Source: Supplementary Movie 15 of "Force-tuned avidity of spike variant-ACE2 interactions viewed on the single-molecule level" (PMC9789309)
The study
The authors use high-speed atomic force microscopy (AFM), single-molecule force measurements and simulations to examine how purified Spike trimers move and bind ACE2. A trimer has three receptor-binding domains (RBDs), a central domain and a stalk.

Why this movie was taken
It belongs to a set (Movies 14-19) of Delta and Omicron (B.1.1.529) Spike trimers, made for comparison with the Wuhan reference strain. The caption does not say which variant this is; Delta is likely from the order, but unsure. No added ACE2 is mentioned for this set. The protein lies on mica in buffer; there are no cells and no fluorescence. Brightness shows height (brighter is higher). Two panels show the same recording: left, the image alone; right, with coloured marks and tracks of manually followed points (the methods list RBDs, stalk and central domain; no colour key is given). 94 frames, about 0.37 s apart, 0 to 33.954 s by the printed clock. Scale bar 20 nm; each panel is about 100 nm wide.

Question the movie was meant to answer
Do the parts of a single Spike trimer change position over time, and if so how and how far?

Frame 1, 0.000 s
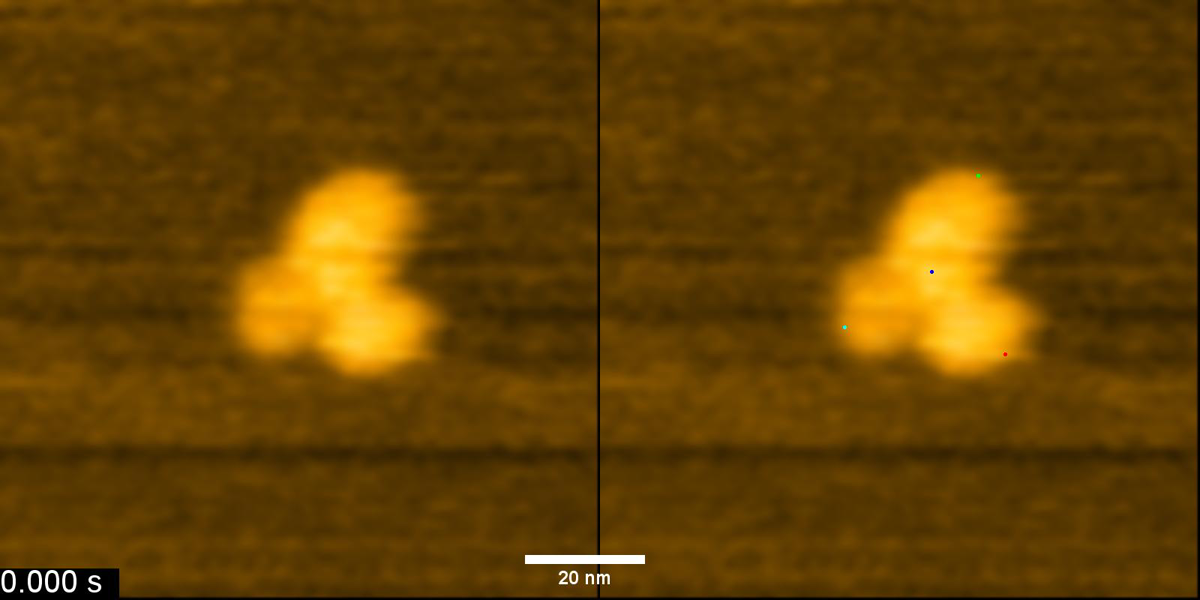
A single Spike trimer, the protein SARS-CoV-2 uses to enter cells, lies on mica in buffer. Each of its three protomers has an S1 part, carrying the RBD, and an S2 part, which helps build the central core and the stalk. On a virion the stalk anchors the head in the membrane, and each RBD can hinge between a "down" position and an "up" one that exposes the ACE2-binding surface; flexible joints in the stalk let the head tilt (PMC7665311). With no ACE2 mentioned here, the recording tests how far the parts move on their own, driven by thermal motion and restrained by contact with the mica.

The trimer starts open and splayed: three lobes radiate from a shared centre, with clefts between them, spanning about 34 nm, a figure widened by the tip. The tracked outer points all sit roughly 17–19 nm from the central one. The lobes are most likely the three RBD-bearing arms. In closely related recordings, Spikes lay stalk-up with three RBDs on the mica, the RBD tips averaging about 20 nm from the centre (PMC13528683); another recording of this study marks a fourth outer point, perhaps a separately visible stalk. The lobes are not equivalent, since one is longer and the one on the opposite flank stands lower, probably lying flatter. Each looks too large to be a bare RBD, so it probably includes more of S1, and one frame cannot show whether an RBD is "up".

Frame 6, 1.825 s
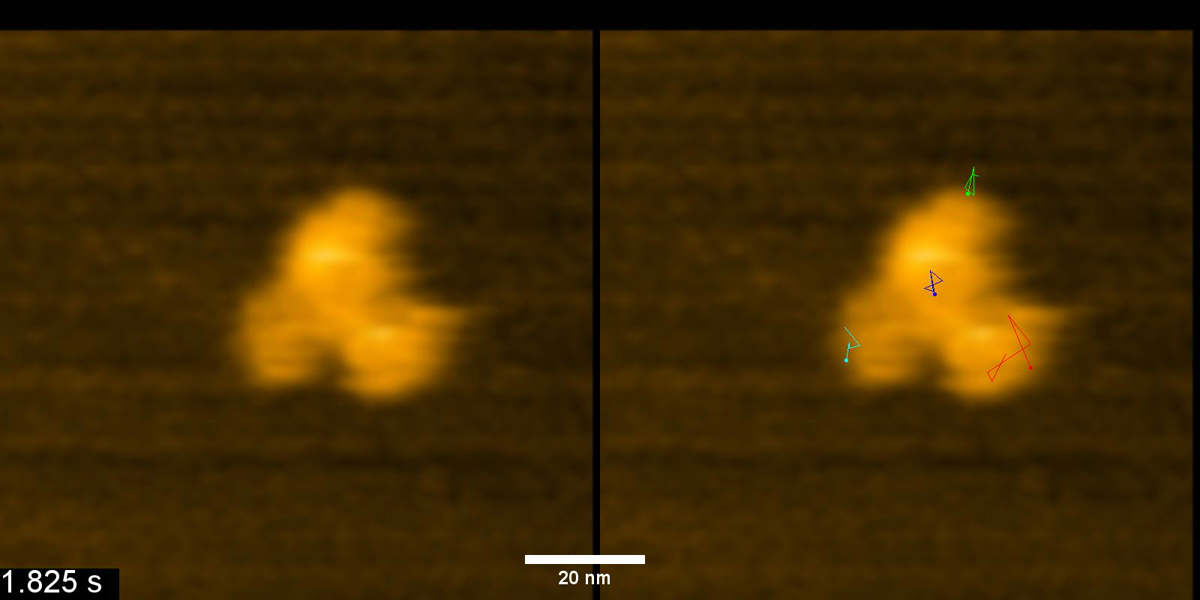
The trimer stays assembled while one lobe swings about the shared centre. That lobe, opposite the longest one, first folds in beneath it (0.365 s), then swings outward by 1.095 s, and by 1.825 s is partly back, leaving a clear cleft beside the low-lying lobe. Measured from the central mark, its tracked point sweeps an arc of roughly 35° while staying about 15–20 nm away, so it pivots more than it stretches, as expected of a flexible joint. The other two outer points hold their distance from the centre to within a few nanometres, probably because those lobes grip the mica better.

The last jump, about 9 nm, overstates the internal motion, because all four points shifted the same way. The thin spur on the mobile lobe suggests motion within a single scan, though tip drag could also cause it.

Thermal motion probably drives the swing, perhaps helped by tip pushing. It fits the arc-like RBD movements reported for other Spikes on mica (PMC13528683), but sideways motion does not establish an RBD up/down switch.

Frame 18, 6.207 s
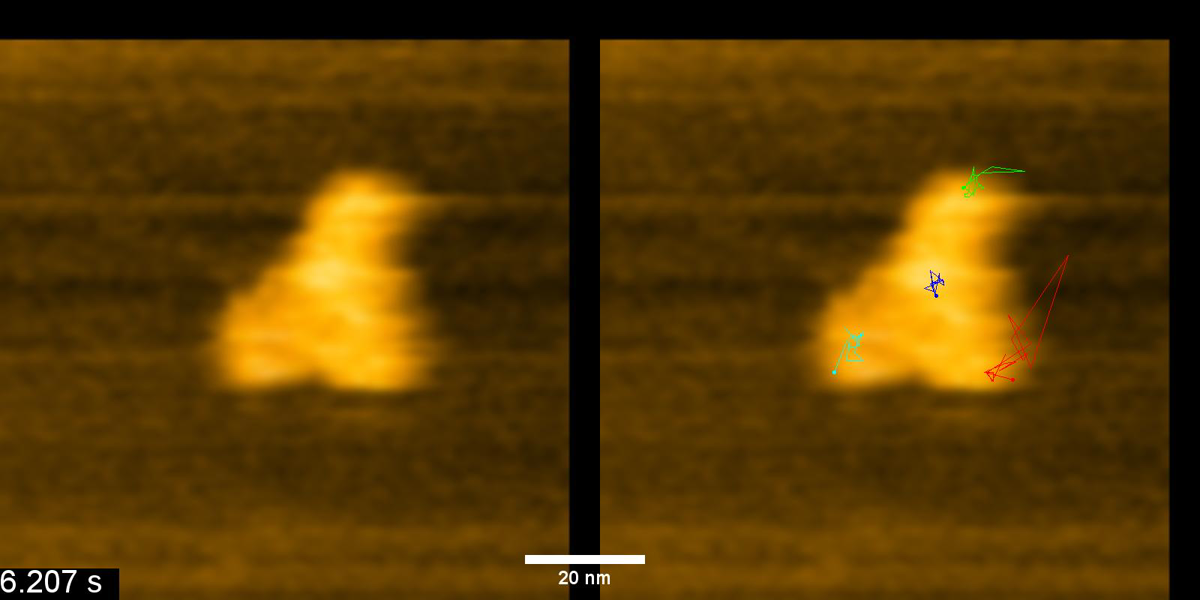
The trimer keeps rearranging around a steady core, and flexibility is no longer confined to one lobe. The mobile lobe's tracked point makes a roughly 20 nm excursion and returns by about 2.6 s. That lobe then settles closer to the low-lying one, and the cleft between them narrows to a notch.

The longest lobe now changes most. It broadens, shows two bumps at 4.016 s, then becomes a slim, tilted arm at 5.476 s. Its tracked point reaches about 24 nm from the central mark, then returns to about 18 nm by 6.207 s as the base thickens again. The lobe probably contains two parts that can separate, perhaps neighbouring S1 domains or an arm overlapping the stalk. This weakens my earlier suggestion that firm mica contact holds this lobe in place.

The central point stays within a few nanometres, so the core probably acts as a hub for thermally driven arms. The ragged edges suggest motion during scanning or tip drag, and no RBD "up" state can be assigned.

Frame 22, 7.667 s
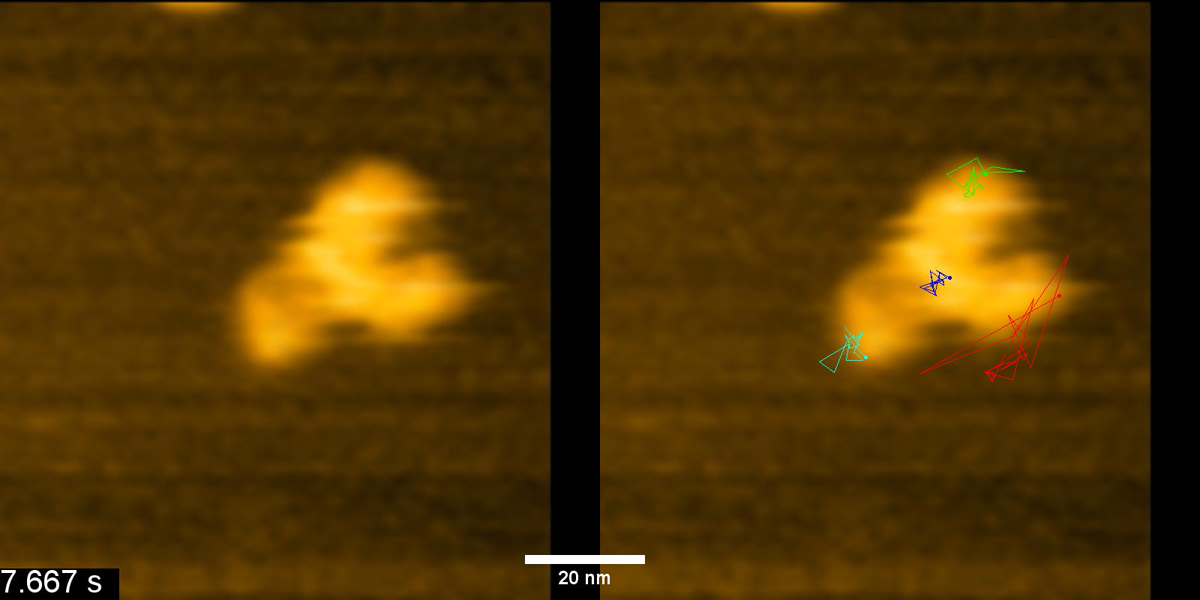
The trimer's mobile lobe now makes its widest swings so far, while the core and the other two lobes stay comparatively settled. By 6.572 s the lobe has turned away from its low-lying neighbour. At 6.937 s the trimer is compact and tallest near its centre, probably because part of the lobe is folded onto the core. At 7.302 s a narrow knob projects beside the low-lying lobe; by 7.667 s the lobe points outward again, with deep clefts on both sides.

In that last step the tracked point jumps about 27 nm, an arc of roughly 90°, yet stays 17–19 nm from the central mark, consistent with a pivoting tether. The lobe's closer approach to its neighbour was therefore temporary.

Such reach exceeds that of RBD-up structures solved by cryo-EM, about 5 nm from the centre of mass, but RBDs of mica-adsorbed Spikes commonly extend about 20 nm (PMC13528683). A whole S1 arm loosened and held on the surface is therefore the likelier reading. However, streaks at 7.302 s suggest motion or tip drag during scanning, so the knob could be only part of the lobe, making the arc an overestimate.

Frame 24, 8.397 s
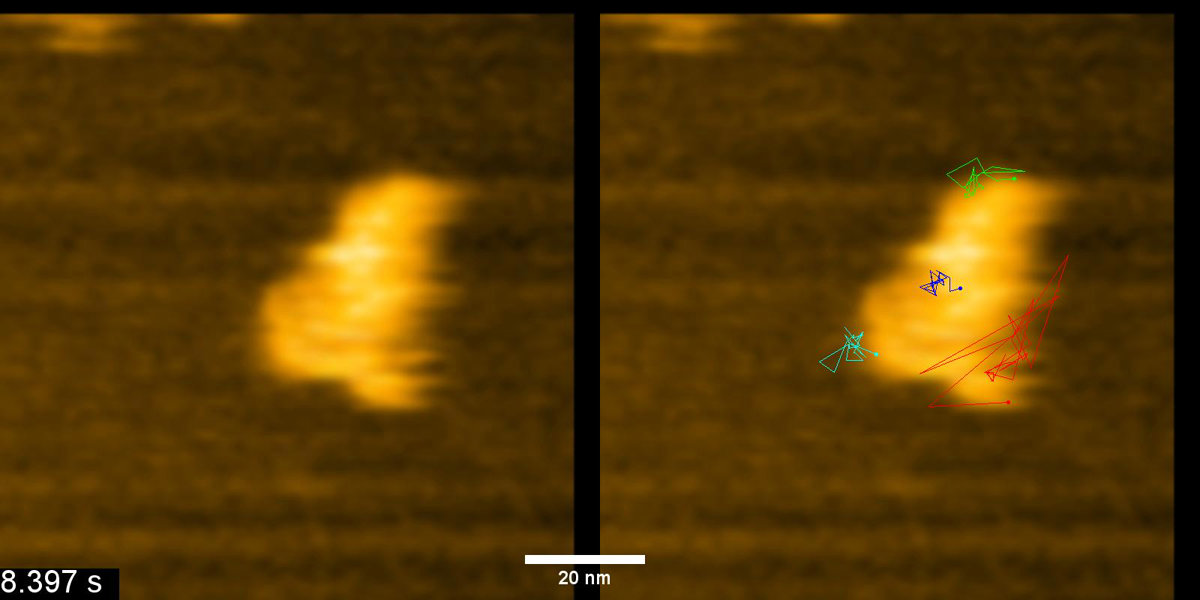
The trimer's mobile lobe swings back toward the low-lying lobe, reversing the previous step and closing the cleft that had separated them. By 8.032 s a blunt lobe projects beside the low-lying one. The tracked point has jumped about 28 nm, again roughly 90° around the centre, then swings back about 30° by 8.397 s, while staying about 20 nm from the central mark. The lobe therefore samples at least two orientations, one of them repeatedly. The broader shape here supports my last reading of a genuine swing, because the earlier thin knob alone could have been a fragment.

By 8.397 s the mobile and low-lying lobes form one broad mass, and the longest lobe continues into it as a tall, straight ridge without a cleft. Thermal folding probably packs the arms together, though lateral contact does not prove binding. Streaks at 8.032 s near the lobe's former position suggest motion during the scan, or tip drag; a different part emerging could also mimic this swing.

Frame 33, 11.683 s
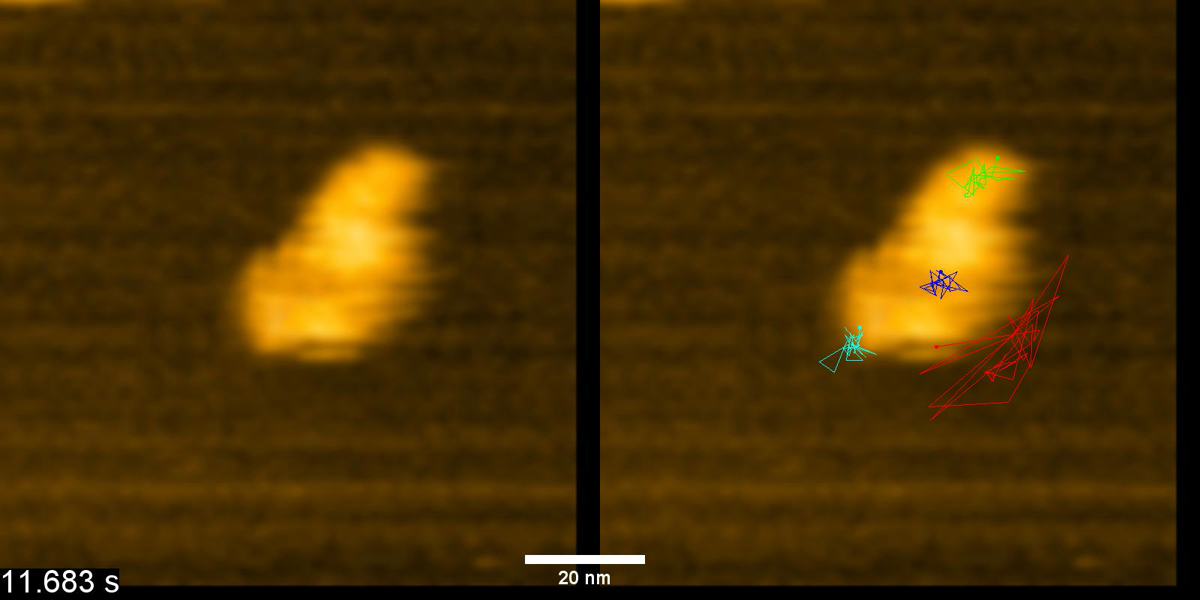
The trimer opens its mobile lobe, swings it deep beside the low-lying lobe and out again, then packs it in once more. By 8.762 s the lobe reaches outward again, its split, streaked outline suggesting motion during the scan or tip drag, and at 9.493 s it is still a ragged flank. At 9.863 s it has swung past the low-lying lobe and projects beyond it as a smooth, blunt knob, about 21 nm from the central mark. One scan later (10.223 s) it is back outside, blunt, with a notch separating it from the longest lobe; the swing covers 75–80°. Because the knob is compact and smooth, this reversal is a genuine reorientation rather than streaks. The lobe then stays outward for about a second, to 11.318 s, so it has probably paused.

By 11.683 s the lobe has merged with the low-lying one, and its tracked point lies only about 12 nm from the centre. The lobe therefore also folds inward or overlaps its neighbour, which qualifies my picture of a pivot at nearly constant reach. The other tracked points shift only a few nanometres. Reversible thermal motion of one S1 arm around an intact core fits best, with outward and packed positions each revisited.

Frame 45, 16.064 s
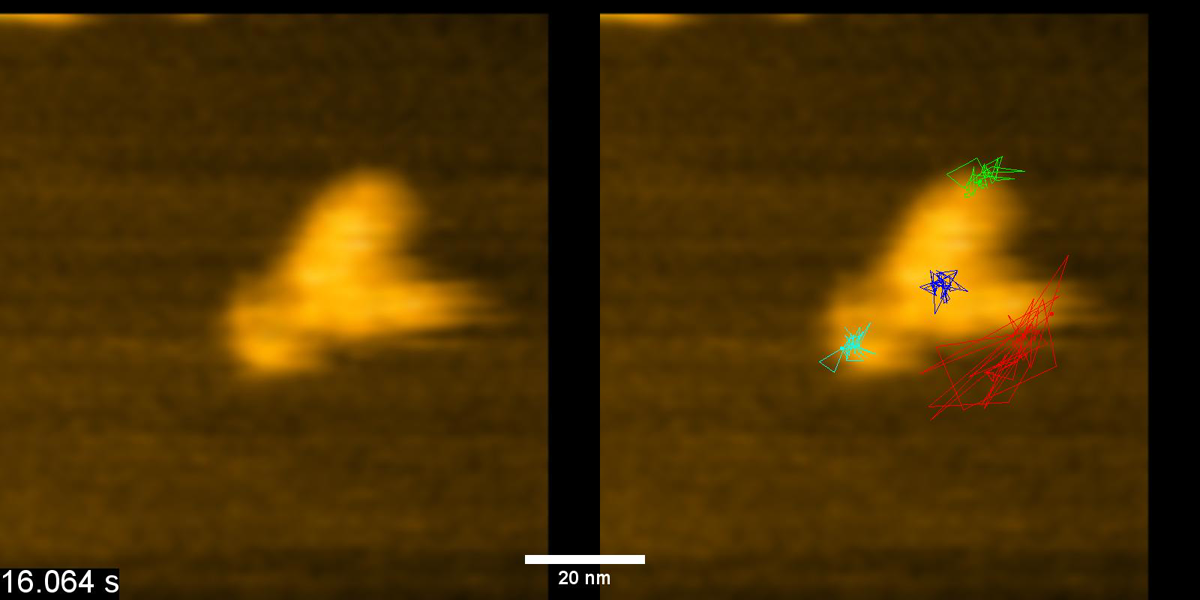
The trimer's mobile lobe opens again and moves through several orientations, so two preferred arrangements alone now look too simple. At 12.413 s it is an oblique bar, nearly 30 nm long and largely cut off from the core by clefts. That is long for one lobe, so the bar is probably a lobe sweeping sideways while it was being scanned. By 13.874 s the lobe is short and rounded against the tall core. At 14.604 s it projects beneath the core, far from the longest lobe; it turns outward by 14.969 s, back again by 15.699 s, and by 16.064 s stands out as a tapered arm roughly 60° round from its 14.604 s position, 20–22 nm from the centre in both cases.

The central and two other tracked points shift only a few nanometres, so a steady hub with a flexible tether still fits. At 14.604 and 15.334 s the longest lobe also broadens, but the streaks fall mostly on one flank, so tip lag or drag may contribute. The lobe shows no progressive detachment, and its changes of reach fit a loosened S1 arm.

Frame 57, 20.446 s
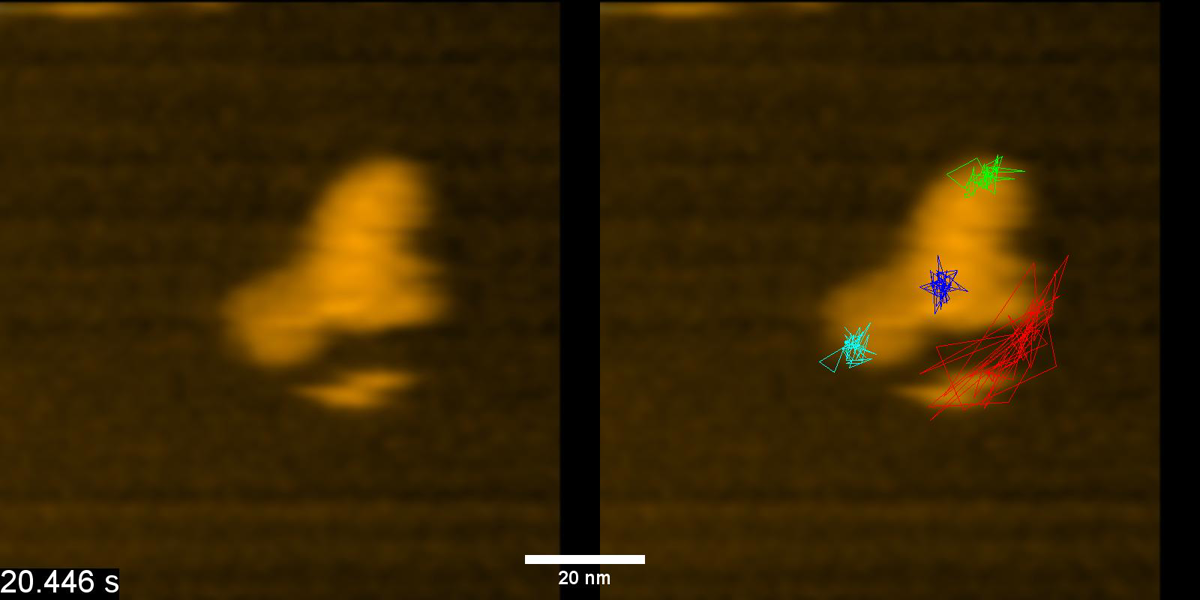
The trimer's mobile lobe keeps switching between packed and outward positions, and now seems to move fast enough for one scan to catch it in pieces. It packs against the low-lying lobe at 16.795 s, and by 17.525 s a cleft separates the two. It is blunt and outward at 18.255 and 18.985 s, perhaps a pause of around a second, then packs in again by 19.715 s. These returns suggest favoured orientations with intermediates, not a steady opening.

Two consecutive scans then show it split. At 20.081 s spurs point outward while thin slivers lie beyond a gap, and at 20.446 s a short stub ends abruptly and a separate sliver, about 20 nm long, lies beyond a gap of roughly 7 nm. The sliver is about 17–18 nm from the central mark, within the lobe's usual reach, so the lobe probably swung between scan lines tens of milliseconds apart, in both scans. A linker too thin to resolve or true detachment could also explain the gap. The core and other two lobes remain comparatively settled, favouring a flexibly tethered S1 arm. The general dimming includes the mica, so it does not show the protein flattening.

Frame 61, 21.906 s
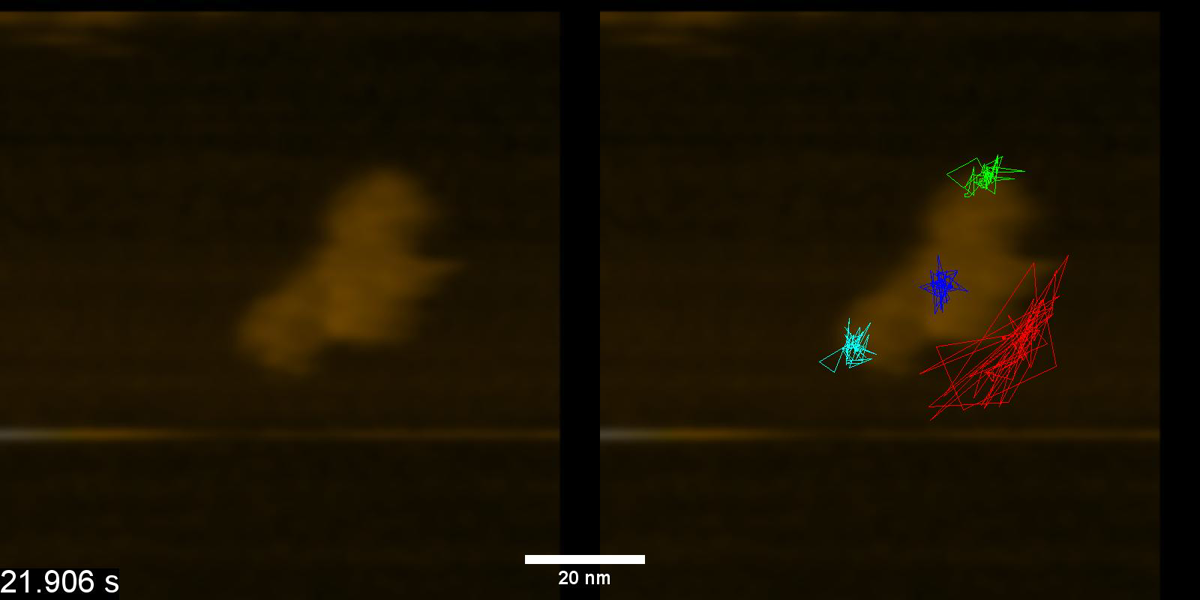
The trimer's mobile lobe proves to be still attached, so the separate sliver in my last note was most likely one lobe caught in pieces as it moved, not a fragment breaking away. By 20.811 s no free piece remains and the lobe is packed, ragged-edged, against the low-lying one. At 21.176 s it is a smooth, rounded arm continuous with the core, parted from its neighbour only by a notch. By 21.541 s it has swung roughly 45–50° away from that neighbour, its tip still about 18–19 nm from the central mark, again fitting a flexible tether.

At 21.906 s the lobe looks short and broad, but a thin spur reaches outward from it, probably the lobe caught on a few scan lines, or tip drag. The abrupt dimming also affects the mica and comes with a bright scan line, so it does not indicate collapse. The core and other two lobes persist, so thermal motion of one S1 arm around an intact hub remains the best reading.

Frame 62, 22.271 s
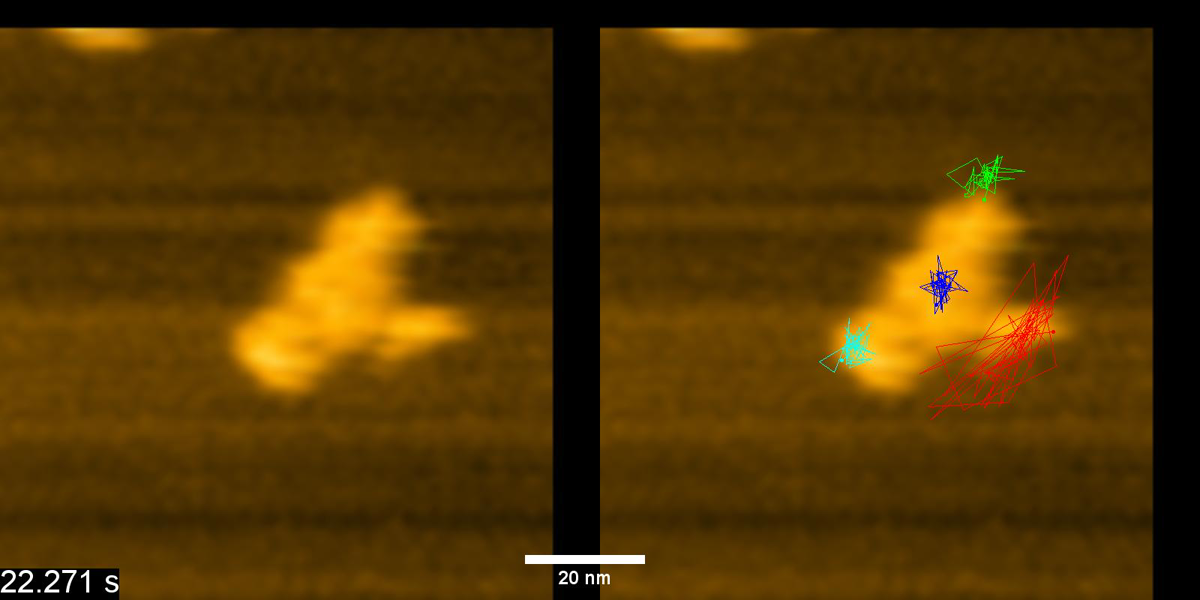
The trimer's mobile lobe extends outward from the short, broad mass it formed one scan earlier. It now projects as a slim arm, about 13 nm beyond the core's edge and joined to it by a narrow neck, leaving a wide cleft beside the low-lying lobe. Its tracked point lies about 20 nm from the central mark, and the arm points within roughly 20° of the previous spur. This makes it more likely that the spur was the lobe caught while moving. The ragged, slanting underside suggests that it is still moving during the scan.

An arm this thin, despite tip broadening, could be an S1 arm stretched on its linker, but motion could equally have trimmed its apparent width. The low-lying lobe now looks nearly as tall as the core, so my "low-lying" label may describe a changeable posture; uneven mica baseline contributes. The recovered brightness confirms that the trimer had not collapsed. The remaining lobes shift mainly together with the field, consistent with drift.

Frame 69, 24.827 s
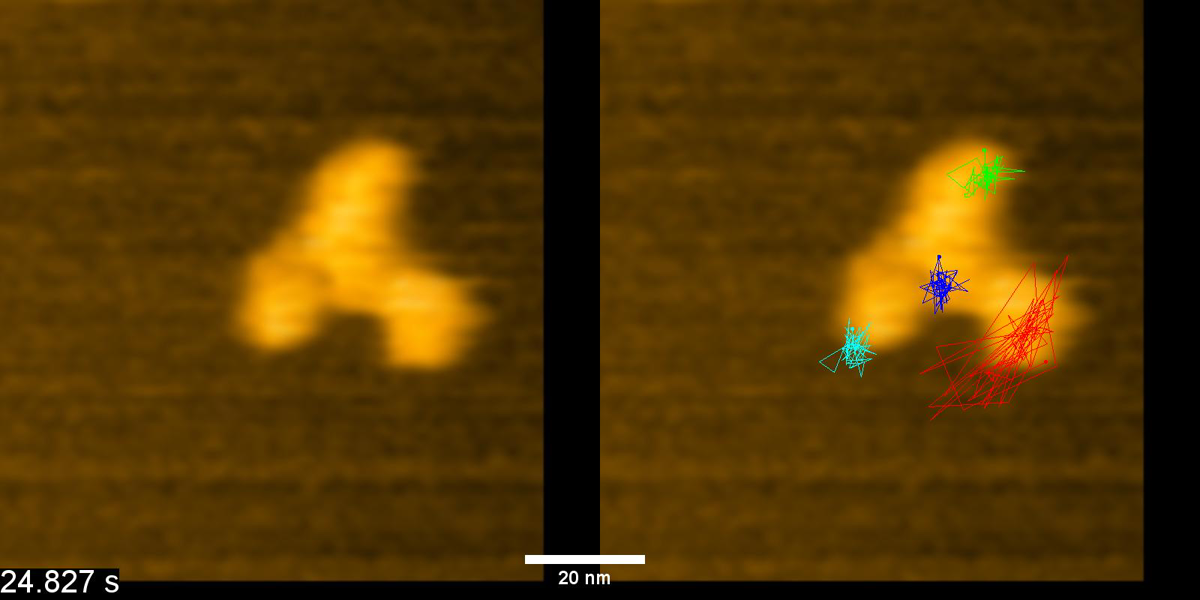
The trimer completes another cycle of its mobile lobe: the lobe thickens beside the core, packs toward the low-lying lobe, then reopens. The slim arm broadens by 22.636 s and is a blunt, smooth-edged lobe by 23.001–23.366 s, probably a brief pause close to the core. By 24.097 s it is reduced to a ragged flank with thin spurs, and at 24.462 s the two lobes form one mass with a streaked lower edge, as expected if the lobe moves during scanning or is dragged by the tip. One scan later it stands out as a lobe roughly 15 nm across, behind an open cleft about 10 nm wide.

The slim shape was therefore transient, and the repeated broad form fits a globular S1 arm. The lobe's tracked point now lies about 25 nm from the central mark, its longest reach noted so far, while the other two remain near 19–20 nm. The low-lying lobe also stands taller than it did earlier, matching or exceeding the core at 24.097 s, which supports a change of posture. All three lobes remain joined, so packing is still reversible, probably thermally driven.

